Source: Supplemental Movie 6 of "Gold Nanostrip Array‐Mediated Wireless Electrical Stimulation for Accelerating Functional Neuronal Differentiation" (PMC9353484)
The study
The authors grow neural stem cells from the forebrains of E13.5 C57BL/6 mouse embryos on ordinary tissue culture plastic, silicon, or an array of gold nanostrips, with or without a magnet rotating above them (300 rpm, 20 min a day), and test how the cells differentiate.

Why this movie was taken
It is part of a functional test of the differentiating cells. Cells are loaded with the calcium dye Fluo-4 AM (green, brighter when calcium inside the cell rises) and filmed by confocal microscopy with the neurotransmitter acetylcholine (label ACh; 500 µM in the methods). By its number, this should be the untreated control: cells on culture plastic without the rotating field, imaged at day 7, 9 or 10 of culture; the exact day is not certain. The same label would also suit the matching movie of field-treated cells on gold nanostrips at day 5. Single panel; printed scale bar 0 to 250 µm. No clock is printed, and the frame interval and moment of addition are not given.

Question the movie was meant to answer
Does calcium fluorescence in these cells change with acetylcholine, and if so, when and where?

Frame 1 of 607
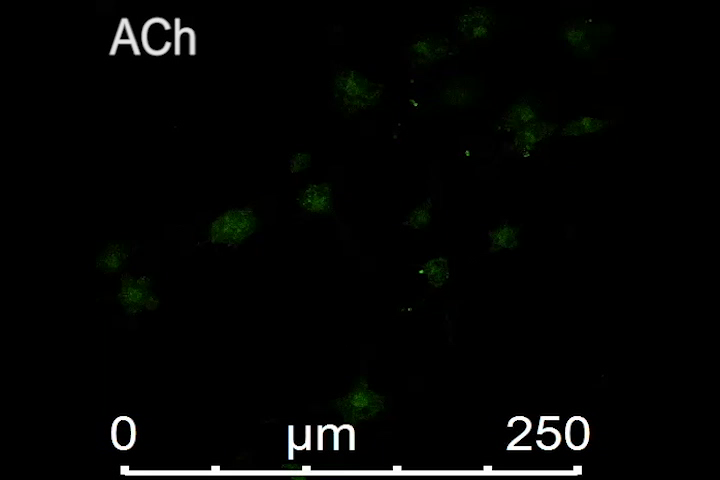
These cells descend from embryonic mouse forebrain stem cells and are differentiating, so the population may mix progenitors, young neurons and glia; Fluo-4 alone cannot tell them apart. A resting cell keeps cytosolic calcium near 100 nM by pumping it out across the plasma membrane and into the endoplasmic reticulum. In other neural cells, acetylcholine can break that balance in two ways: nicotinic receptors open cation channels, letting calcium in directly or through voltage-gated channels after depolarisation, while Gq-coupled muscarinic receptors generate IP3, which releases calcium from the reticulum. The experiment therefore asks whether these cells have built a working receptor and its calcium machinery, a functional sign of maturation that is not exclusive to neurons.

At this moment the cells look to be at rest. Some fifteen well-separated cell bodies, mostly about 15–25 µm across, hold weak, grainy Fluo-4 signal, and none stands out as strongly activated. Several are brighter toward the middle, probably where the soma is thickest or over the nucleus. Few processes are visible, though thin ones could hold too little dye to detect. The small intense specks beside cells are probably debris or trapped dye rather than calcium signals. Since Fluo-4 intensity also depends on loading, differences between cells do not rank their calcium, and one frame cannot show whether acetylcholine is already present.

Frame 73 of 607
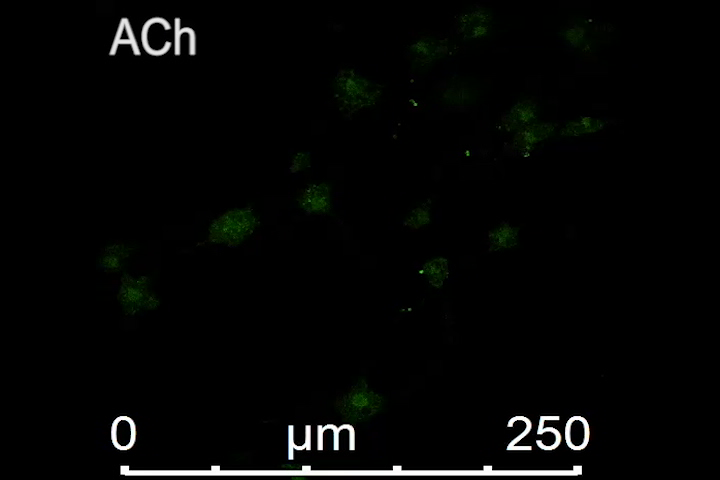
The cells keep their cytosolic calcium steady over this interval: no soma brightens beyond the small grainy flicker, and no rise spreads from one cell to a neighbour. Calcium entry and leak are therefore probably still matched by the pumps, and the Fluo-4 level seen at the start can serve as a baseline for any later response. Immature neurons and progenitors in other cultures often fire spontaneous calcium transients, but none is evident here, although a brief one could fall between the sampled moments.

This quiet does not yet show that the cells lack acetylcholine receptors, because the transmitter may not have reached them. If it is already present, then any response so far is too small to see. The bright specks stay fixed in place and nearly constant, which supports reading them as debris or trapped dye.

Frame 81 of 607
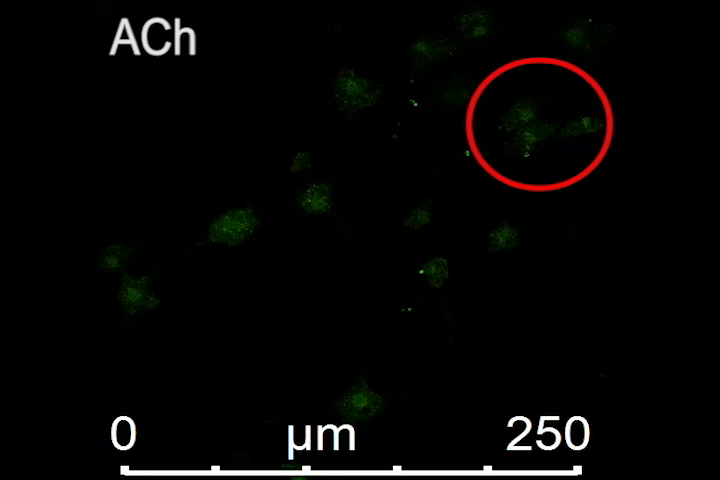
The cells are still holding calcium at the resting level. The only new thing is a ring drawn by the authors around a close group: two or three apparently touching somata and an elongated neighbour lying just beside them. Inside it, Fluo-4 in each soma stays as weak and grainy as before, and cells outside the ring are equally steady, so no calcium entry or store release large enough to detect has begun in either place.

The ring probably picks out cells whose behaviour the authors want compared with the baseline, but it does not show that acetylcholine has just arrived. The group is a useful place to watch because its members lie so close together. If they brighten together, a shared stimulus acting on each cell's own receptors would be the simpler reading; a delayed rise from one to the next would suggest signalling between them, for example through gap junctions or released ATP, as in other neural progenitor and glial cultures.

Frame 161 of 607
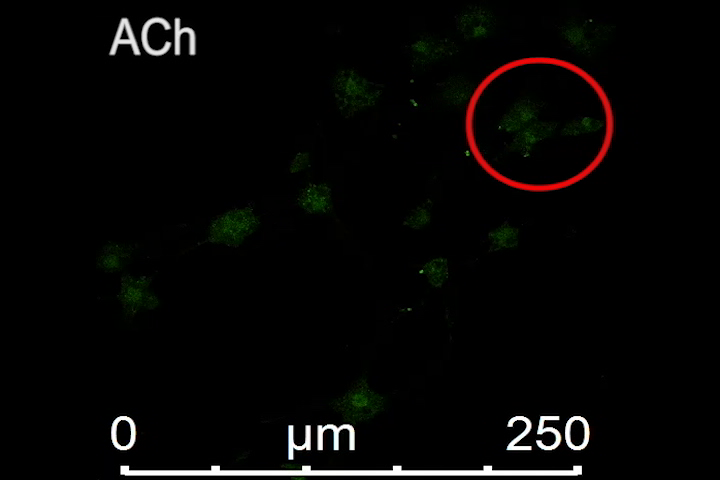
One ringed cell now raises its cytosolic calcium. Along the flank of the upper touching soma that faces away from the elongated neighbour, over roughly 14 by 8 µm, Fluo-4 begins to climb just after the ring appears, is half again as bright by about frame 105, and has doubled by now. The whole flank rises together, with no clear wave along it. The lower touching soma and the elongated cell stay at baseline, so the response belongs to one cell, not to the group.

Receptor-driven calcium entry or store release would produce such a rise, and its timing with the ring suggests that this is the change the authors marked. The slow climb could reflect store release sustained by entry, or acetylcholine arriving gradually; the movie does not separate these, and a spontaneous rise is also possible. The bright patch of the same soma gains far less, so it probably holds dye that barely follows cytosolic calcium.

More gently, the pale cell beside the ring brightens, and faint processes and thin margins emerge across the field. A small focus shift toward the culture surface probably explains these, but not the flank, which started earlier and rose far more than the soma it belongs to.

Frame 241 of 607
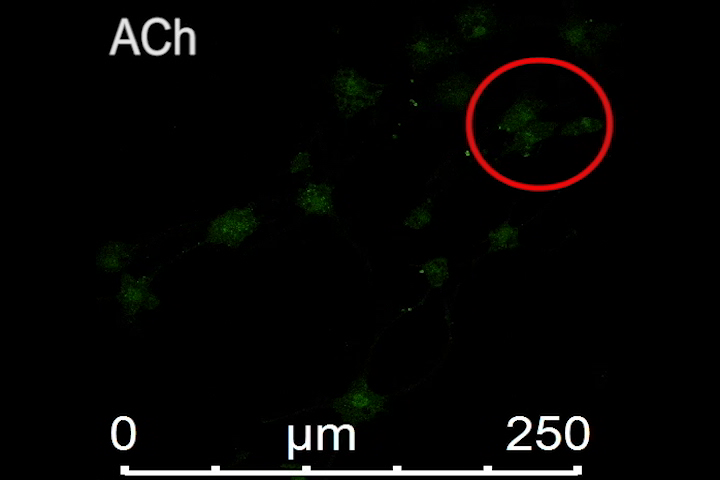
The responding cell holds its calcium high: Fluo-4 along its flank reaches a plateau a little over twice the starting level from about frame 185 and is still there now. A rise held this long needs continued release or entry to balance the pumps, so a brief nicotinic current that desensitises would not be enough alone. In human oligodendrocyte progenitors, muscarinic agonists release stored calcium and add store-operated entry (PMC9007940); a similar pairing is possible here, but receptor type is untested.

Its neighbours do not follow. The lower touching soma and the elongated ringed cell stay at baseline despite lying so close, so whatever coupling they have has not yet passed on a detectable rise.

Two thin processes now curve from the star-shaped cell near the scale bar toward the cell above it, and a faint beaded one runs between somata at the far side of the culture. They appear along much of their length and in several places at once, as expected from the focus shift rather than outgrowth. The pale cell and one soma at the far edge have brightened to about 1.4 and 1.2 times their start and stay there, probably for the same reason. The broad cell outside the ring shows dark rounded gaps, probably vacuoles or organelles that exclude the dye.

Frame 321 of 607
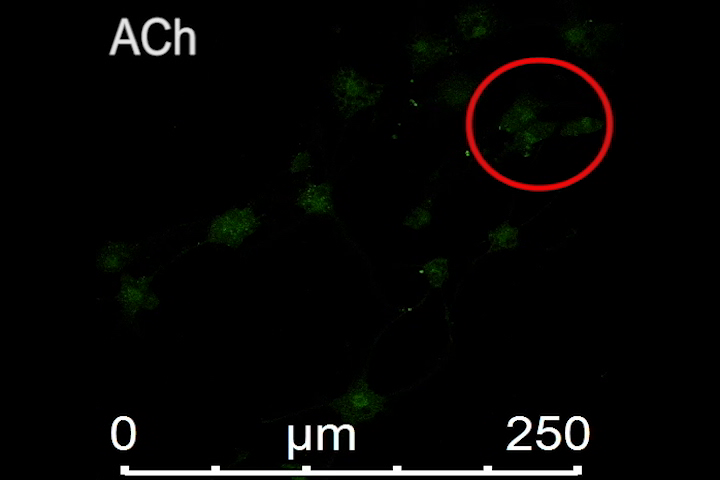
The calcium response is starting to pass its peak in the first cell while a second one begins to respond. Fluo-4 along the first flank falls slowly from a little over twice its starting level to about 1.9 times, so pumping is beginning to outpace release and entry. From about frame 305 the elongated ringed neighbour, flat until now, brightens in the part of its body nearest the group and is about a fifth above baseline here.

The authors' ring therefore encloses two cells that respond one after the other. The lower touching soma between them stays near its starting level, so no visible relay links the two. The delay could reflect separate receptors with different thresholds, late arrival of transmitter, spontaneous activity, or a signal such as released ATP that leaves the intermediate soma quiet.

The thin process from the soma beside the brightest cell can now be followed to the looping processes of the star-shaped cell near the scale bar, and the two seem to meet at a pair of bright specks. The specks stay fixed and show no transient, so they are probably debris or swellings. Parts of this path were already faintly visible, so focus remains likelier than growth.

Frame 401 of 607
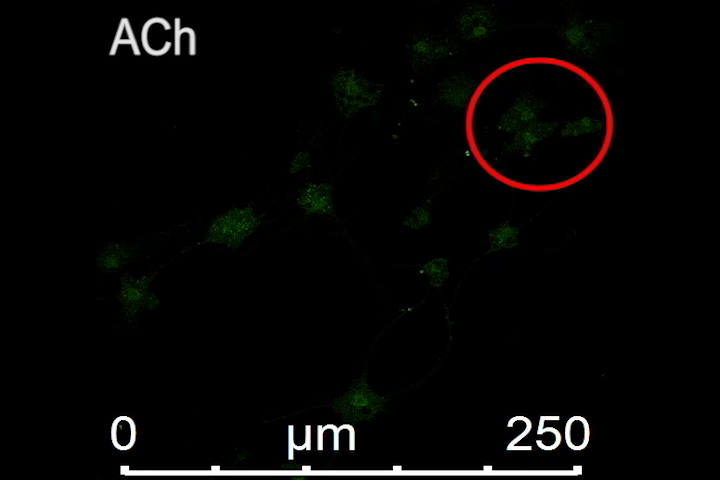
The elongated ringed cell goes through its calcium rise as the first cell recovers. Fluo-4 in the part of its body nearest the group climbs to about 1.4 times its starting level, holds there from about frame 337 to 385, and is now just past that, while the first flank drops from about 1.9 to 1.5 times. The two cells are thus at different phases under the same bath conditions, as expected if each sets its own delay through receptor number, store filling or coupling.

The elongated cell's bright patch does not rise with the body around it. The nucleus usually follows cytosolic calcium, so this patch is more likely dye held in a compartment, or cytoplasm that responds poorly, than a nucleus with free dye. The focus is now fairly steady, and the lower touching soma does not brighten, which argues that the elongated cell's rise is a real calcium change.

A faint beaded process from the small soma below the ring can be traced some way toward the ringed group. It offers a possible route for contact, but that soma shows no rise.

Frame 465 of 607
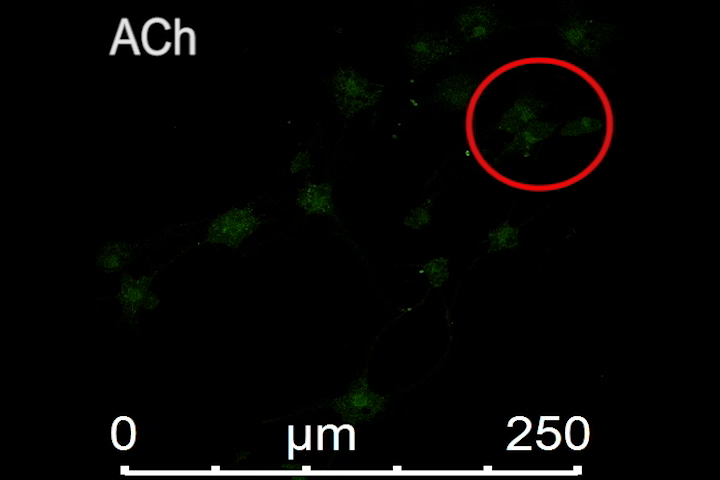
Both responding cells are bringing their calcium back down. Fluo-4 in the elongated cell falls from about 1.3 times its starting level to near baseline, and the first cell's flank falls from about 1.5 to 1.3 times. Their declines are smooth and outlast their rises, consistent with pumps gradually overtaking a waning source as receptors desensitise, stores empty or transmitter thins out; which of these acts is not shown. Neither cell fires a second rise.

The rest of the group behaves differently: the lower touching soma keeps its starting level, and no new soma outside the ring gives a rise and fall. The pale cell beside the ring stays bright instead of recovering, which separates it from the two responders and fits a lasting focus change better. A slow sustained calcium rise in it cannot be excluded.

Because the emerged processes remain visible while the two responders fade, a simple return of the original focus cannot explain their recovery.

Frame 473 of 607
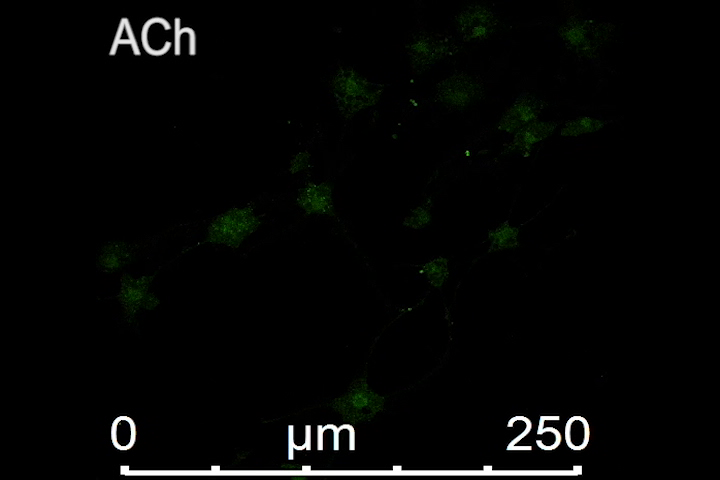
The authors' ring is now gone as the responses it enclosed die away. The elongated cell has returned to about its starting Fluo-4 level, and the flank of the first cell is still about a third above its own, so the ring spans both rises and most of both recoveries. No soma changes abruptly as the ring disappears.

The ring is thus best read as marking these two cellular responses. It began just before the first climb, but neither its appearance nor its removal tells us when acetylcholine was added or whether it was washed out.

The lower touching soma and the bright patches keep their levels, and most cells elsewhere are equally steady, so responsiveness stays confined to a small minority of the visible cells.

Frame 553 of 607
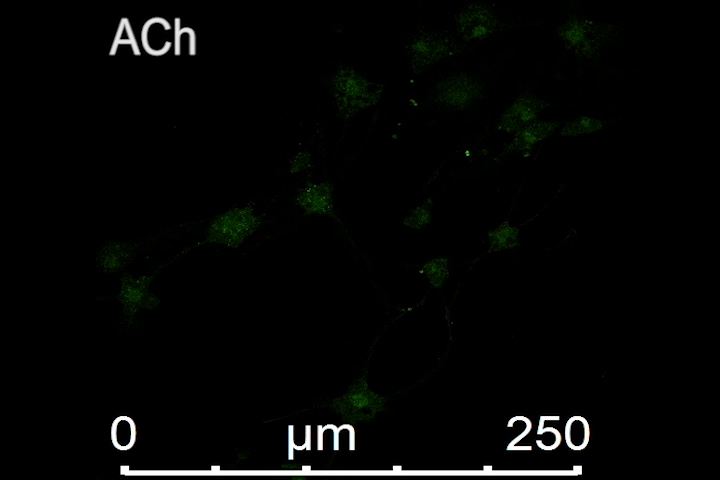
The first responding cell continues its slow recovery, with Fluo-4 along its flank easing from about 1.3 to 1.2 times the starting level and no second rise. Calcium release or entry is therefore nearly back in balance with pumping. The elongated cell goes past recovery: both its body and its bright patch end about a fifth below where they began. Because the patch took no part in the response but dims with the rest, dye loss, bleaching or a local focus change is likelier than calcium falling below its resting level.

No late responder appears elsewhere, apart from the pale cell, which stays bright. Without a positive control such as ionomycin or high potassium, the silent cells may lack receptors, coupling or enough responsive dye.

The processes are somewhat easier to trace: one of the curved processes from the star-shaped cell appears to continue past the nearest soma toward the small angular soma beyond it. Such long extensions belong to cells that gave no soma-wide response, so shape alone does not predict cholinergic function here, and contacts remain unproven.

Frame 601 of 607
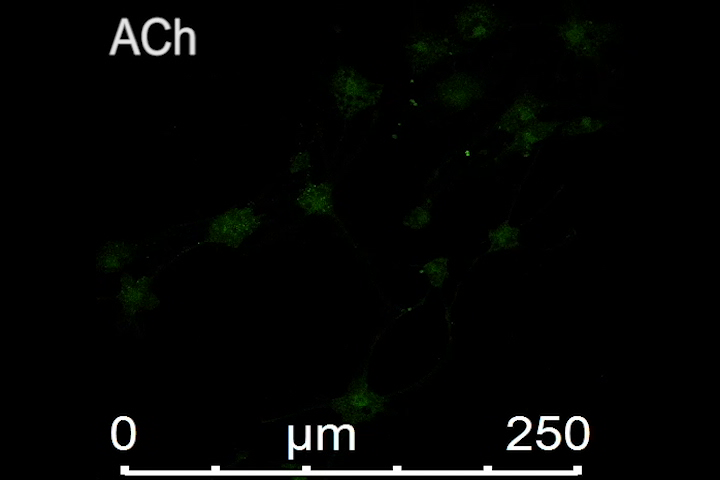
The culture ends with the first responder close to its starting calcium: Fluo-4 along its flank is about 1.1 times baseline. Its rise thus took roughly a sixth of the recording and its recovery most of the rest. The elongated cell is now well below its start, with its body at about 0.6 times and its patch at about 0.75. Several somata at the opposite side have also lost about a fifth, so focus or dye loss probably contributes to the late dimming.

The pale cell beside the ring ends nearly twice as bright as it began, and a soma at the far edge about 1.4 times, with no recovery in either. These slow one-way changes came with the emergence of fine processes and fit focus better than receptor responses, though one field at one focal plane cannot settle it.

A fine process from the small angular soma can now be followed most of the way to the ringed group, a possible contact route that carries no visible signal. If this is the untreated control, a few of its cells can raise calcium during acetylcholine exposure, while most show no detectable response.

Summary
These differentiating neural stem cell descendants hold cytosolic calcium low by balancing leak and entry against pumps, and during this recording two of them visibly leave that balance. With no clock, times are frame numbers.

From frame 1 to about 81 all somata stay near baseline. The authors' ring, present from frame 81 to 471, encloses touching somata and an elongated neighbour. Just after it appears, the flank of the upper touching soma brightens, reaches a little over twice its starting Fluo-4 level at about frames 185–250, and recovers slowly to about 1.1 times by 601. The elongated neighbour follows much later: it begins near frame 305, reaches about 1.4 times at 337–385, and returns to baseline by about 473–497 before dimming further. The lower touching soma does not join in.

Long thin processes become traceable, and the pale cell beside the ring brightens without recovering. A focus change explains these better than growth or a receptor response.

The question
Largely answered for where and in what order. Calcium fluorescence rises and falls in two ringed cells, one after the other, and no other soma shows a comparable rise and fall. The responses are real calcium changes rather than focus alone: the first starts before the field-wide change, both are confined to parts of single cells, and both reverse while the newly visible processes stay in view.

The movie cannot say when acetylcholine arrived, so latency has no answer, and it does not prove that acetylcholine caused the rises. A vehicle control and receptor blockers would. In the paper's GABA recording of what appears to be the same field, the small soma below the ring, flat here, rises by about a third and recovers, whereas the elongated cell stays flat. The first responder's flank is already bright at the start of that recording, so its level also varies outside this response. In the paper's other acetylcholine movie ringed cells rise more than fourfold, so the response here is modest. The presumed untreated identity remains unconfirmed.

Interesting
First, the two neighbours respond in sequence while the soma between them stays quiet (frames 97–473). Separate receptors with different delays, spontaneous activity, or a diffusible signal such as ATP could do this. Confidence is high for the order, low for the cause. Atropine, mecamylamine, apyrase and gap-junction blockers, with a timed addition, would separate these.

Second, the rises are slow relative to the recording and decay smoothly. Muscarinic release with store-operated entry occurs in human oligodendrocyte progenitors (PMC9007940), while nicotine also raises calcium in cultured mouse neural progenitors (PMC3464277), so neither receptor class nor neuronal identity follows from shape of the response. Confidence in any mechanism is low. Calcium-free medium and store depletion, then staining the same cells for βIII-tubulin and GFAP, would test it.

Third, the elongated cell's bright patch stays level while the body around it brightens, and the first responder's patch changes little. The patches probably hold dye in a compartment that reports cytosolic calcium poorly; confidence is moderate. Nuclear, ER and lysosomal co-stains, plus saponin release of cytosolic dye, would distinguish the possibilities.

Fourth, the pale cell ends nearly twice as bright as it began. The same cell also climbs from a similarly low start in the GABA recording, alongside emerging processes, which favours a focus change repeated in each recording; confidence in a calcium change is low. Ratiometric imaging and z-stacks would test it.

